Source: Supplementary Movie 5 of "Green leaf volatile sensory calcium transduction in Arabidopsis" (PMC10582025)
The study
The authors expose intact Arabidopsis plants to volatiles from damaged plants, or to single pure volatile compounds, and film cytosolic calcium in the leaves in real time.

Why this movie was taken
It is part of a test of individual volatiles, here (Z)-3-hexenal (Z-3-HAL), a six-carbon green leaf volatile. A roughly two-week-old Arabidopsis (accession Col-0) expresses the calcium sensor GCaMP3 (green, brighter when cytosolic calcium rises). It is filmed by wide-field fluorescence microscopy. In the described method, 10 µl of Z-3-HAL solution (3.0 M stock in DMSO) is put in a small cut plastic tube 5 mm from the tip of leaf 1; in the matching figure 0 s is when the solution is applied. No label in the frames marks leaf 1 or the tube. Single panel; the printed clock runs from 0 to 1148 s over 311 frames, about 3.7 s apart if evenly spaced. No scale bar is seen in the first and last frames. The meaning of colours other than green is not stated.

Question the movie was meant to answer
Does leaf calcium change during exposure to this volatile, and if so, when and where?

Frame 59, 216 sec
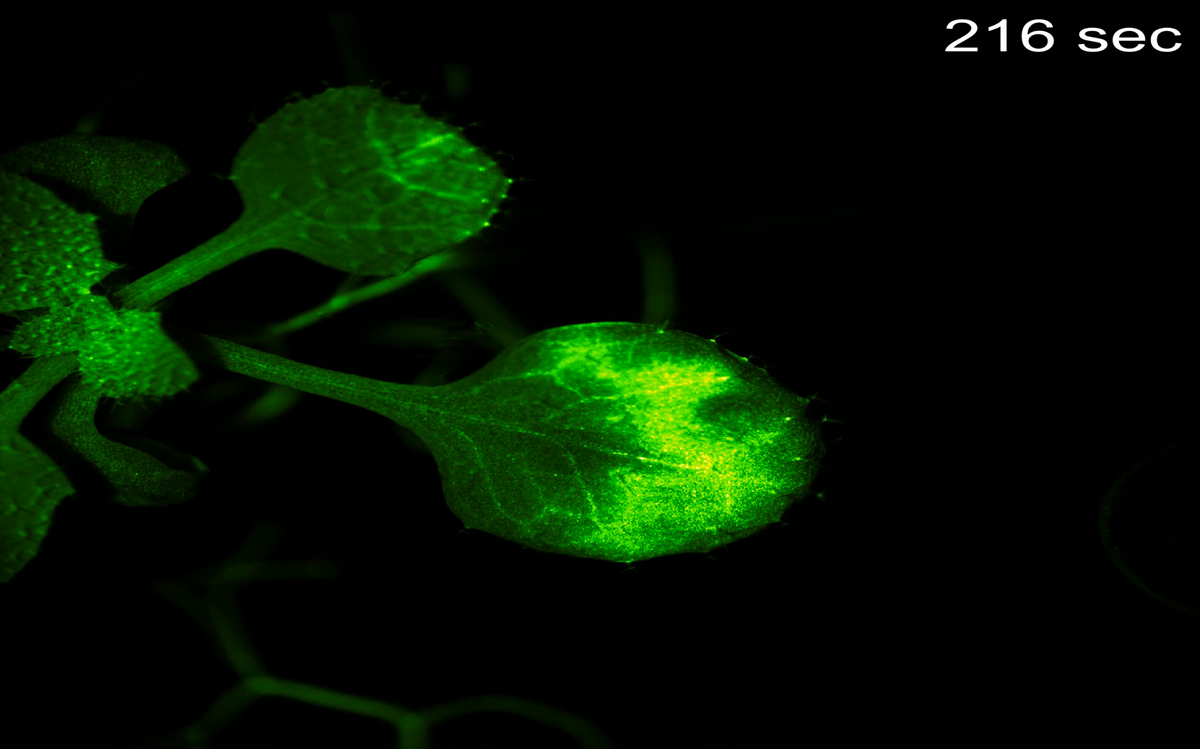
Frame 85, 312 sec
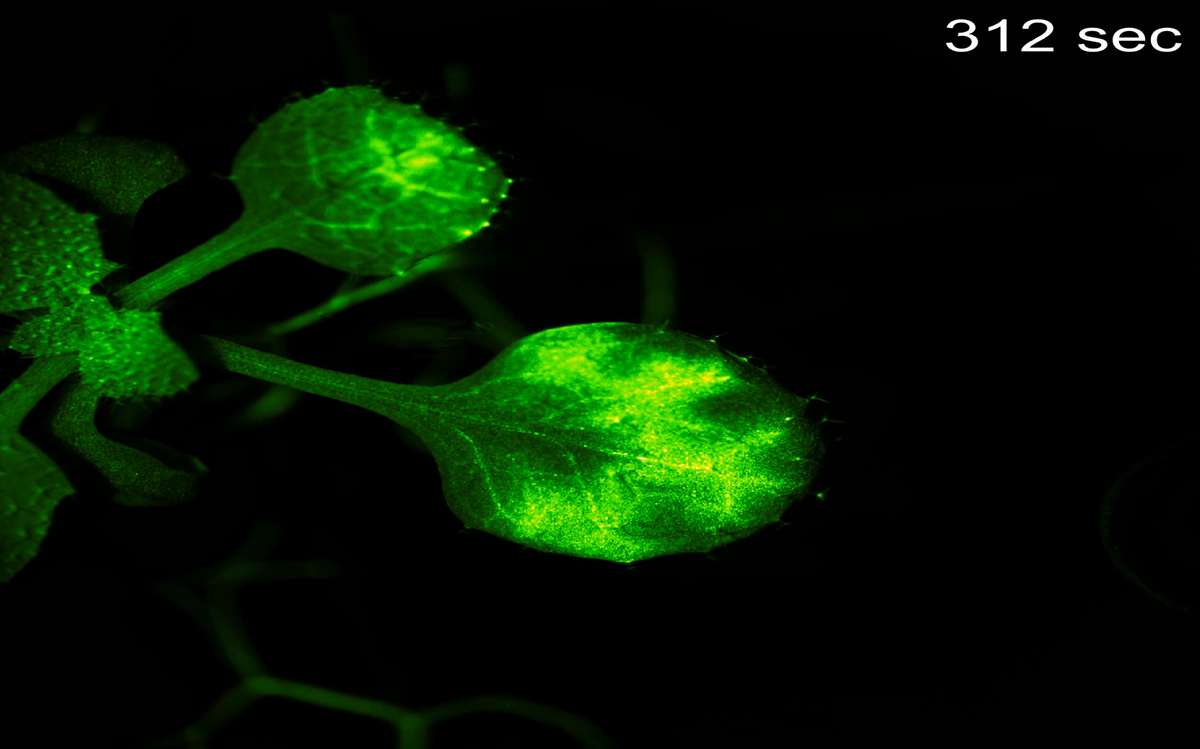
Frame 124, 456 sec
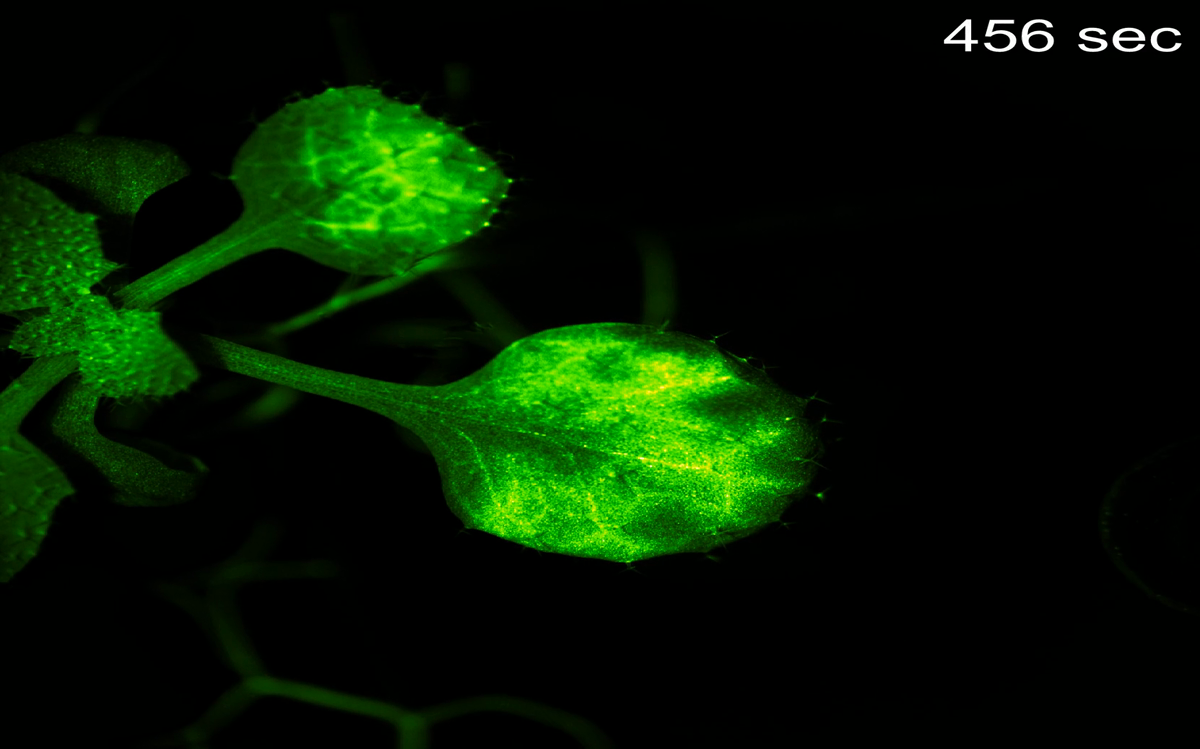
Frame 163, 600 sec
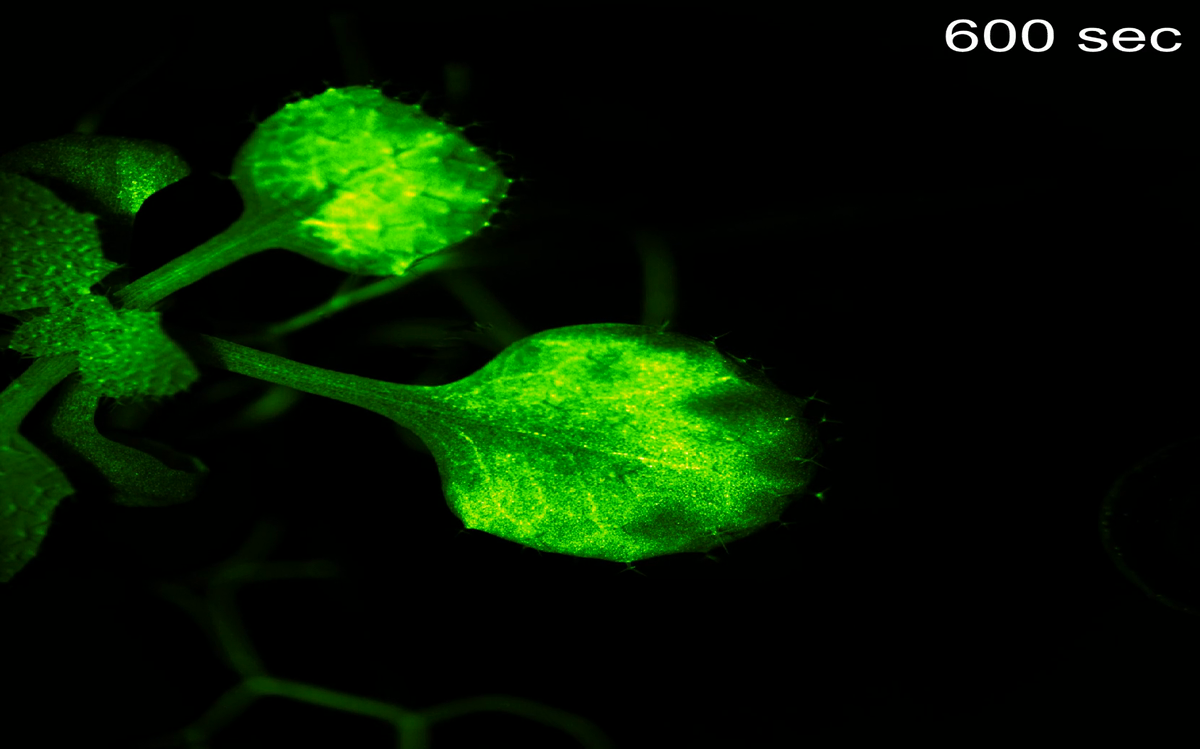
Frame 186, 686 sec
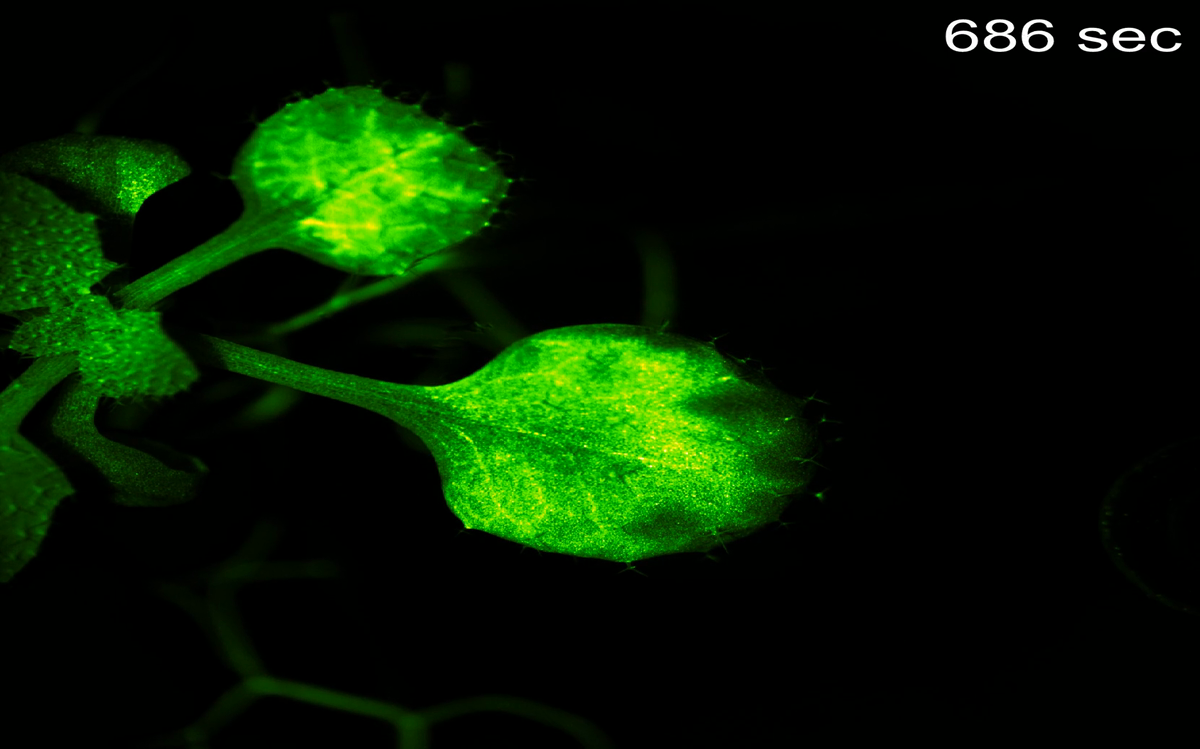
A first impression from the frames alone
Discrete islands switch off inside still-bright tissue and keep nearly fixed borders. Seen: both patches are bright early (about 198-294 s), then dim while surrounding tissue stays high. The oval one is clear from about 312 s and holds its place and outline to 1148 s. The round one appears around 360-394 s and blends into fading tissue by about 834 s. The notes treat the distal zone as a front, but these are isolated islands. The round one lies close to where that margin first lit, so it may be first-on, first-off at a scale of a few areoles. Inference: vein-bounded intervein compartments may share uptake through their own stomata and air space, and so run in step. Local injury or liquid-filled air space could also fix the borders.

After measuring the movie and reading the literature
Leaf patches end their calcium signal early
When an Arabidopsis leaf meets the leaf-damage odour (Z)-3-hexenal, two small patches light up with calcium at nearly the same time as nearby tissue but lose more than half of the signal within about two minutes of their peak, while the tissue around them stays bright for about ten minutes longer.

What is not shown comes first. No reporter separates cell layers in this leaf, no stomata were mapped and no viability stain was used, so the cause of the patches is inferred. Tests for vein-aligned borders in this movie were negative.

What is shown is that a leaf exposed to (Z)-3-hexenal does not simply brighten as a front and fade as a front. Two patches, an oval about 1 mm long and a round one a fifth of a millimetre wide at its core, light up and then dim early inside tissue that remains bright. The oval peaks at 200 s and halves by 311 s; its surround halves at 900 s. The round patch peaks at 241 s and halves by 348 s. Drift cannot account for it. The first reader saw this correctly, except that the patches are dimmer, not off, and the round one partly recovers by about 800 s.

The reader's explanation does less well. If a patch finished first because it started first, neighbours with the same start should also finish early. In 2 of 2 islands here, and 8 of 11 interior patches in the mesophyll-reporter leaf of Movie 9, they do not. The idea keeps some support: 4 of those 11 begin before their surround, and earlier tissue retains less across the distal leaf.

What separates the oval from its surround is the second half of the response: the surround dips near 350 s and climbs again by about 680 s, the oval does not. In Movie 9, intervein tissue flashes and falls to half a median 137 s after peak, close to 107-111 s here, and vein tissue keeps far more of its peak than shifted controls predict. I therefore favour mesophyll transients with a weak or late sustained phase. Against this, 3 of 11 Movie 9 patches do not fit, vein tissue here retains no more than the rest, and Movie 7, also Z-3-HAL, shows no islands. Sublethal injury remains open, since 3.0 M harmed plants in a small cuvette, although the oval never falls below baseline.

The paper prints the pattern without comment: the oval at 370 s in Fig. 3b and dark intervein areas in Fig. 6b. Figs 4, 5 and 8 stop too early to show the late phase. Limited searches found no description. A deciding experiment would image mesophyll and vein reporters together in several leaves, map stomata, repeat the stimulus and stain for viability.

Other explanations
1. Vein-bounded compartments with their own stomatal uptake, first-on first-off (reader): about 0.2. For: intervein islands in Movie 9; earlier onset goes with lower retention across the distal leaf (rho 0.64); 4 of 11 Movie 9 areas start more than 8 s before their ring, and both main islands about 7 s before; the round core is about 26 s earlier by half-peak. Against: onset-matched neighbours stay bright in 2 of 2 here and 8 of 11 in Movie 9; borders miss visible veins. Uptake itself is untested.
2. Local sublethal injury from a high dose: about 0.2. For: 3.0 M source; the review file says viability was affected by 3.0 M in a small closed cuvette. Against: the oval stays at least 1.5x baseline, the round patch recovers. No viability stain; not excluded.
3. Optical (focus, shading, curl, liquid-filled air space): about 0.07. Against: drift at most 0.3 px; baseline only 11% below surround; same first peak. Liquid filling not tested.
4. Display clipping or video artefact: about 0.03. Few pixels at 250 or more; contrast is about 1.8-fold.

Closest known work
Nearest, opened: PMC10582025 (source). Same plant in Fig. 3b and the mesophyll line in Fig. 6b; it pictures the pattern. Left as new: naming and measuring the early-ending patches, and showing that onset-matched neighbours stay bright.
PMC13323021 (opened, passages): GCaMP3 receivers exposed to insect-induced volatiles lacking green leaf volatiles; calcium rises along the midvein. Same: vein versus lamina difference. Differs: other volatiles; no early-ending islands in the passages read.
PMC3779832, PMC7332885 (abstracts only): patchy stomatal behaviour in sunflower and broad bean; no calcium.
PMC9142083 (abstract only): linalool raises calcium in Arabidopsis mesophyll; no patch map in the abstract.

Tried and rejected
Strict first-on first-off: weakened, not fully excluded (onset-matched controls stay bright 2 of 2 and 8 of 11, but 4 of 11 Movie 9 areas start earlier than their ring). Vein-bounded borders here: not supported (P=0.21, 0.49); leaf-wide vein test negative (P=0.65). An earlier border test gave P=0.000 for the oval, but its contour had merged with the tip zone and is discarded. Distance-to-vein in Movie 9 gave almost no rank correlation (0.06), with many veins missed; the shift test replaced it. The Movie 9 high-pass version returned NaN and is not used. Missing second rise as a rule: true in 10 of 11 Movie 9 areas but false for the round island. Death as a fall below baseline: not seen in the oval.

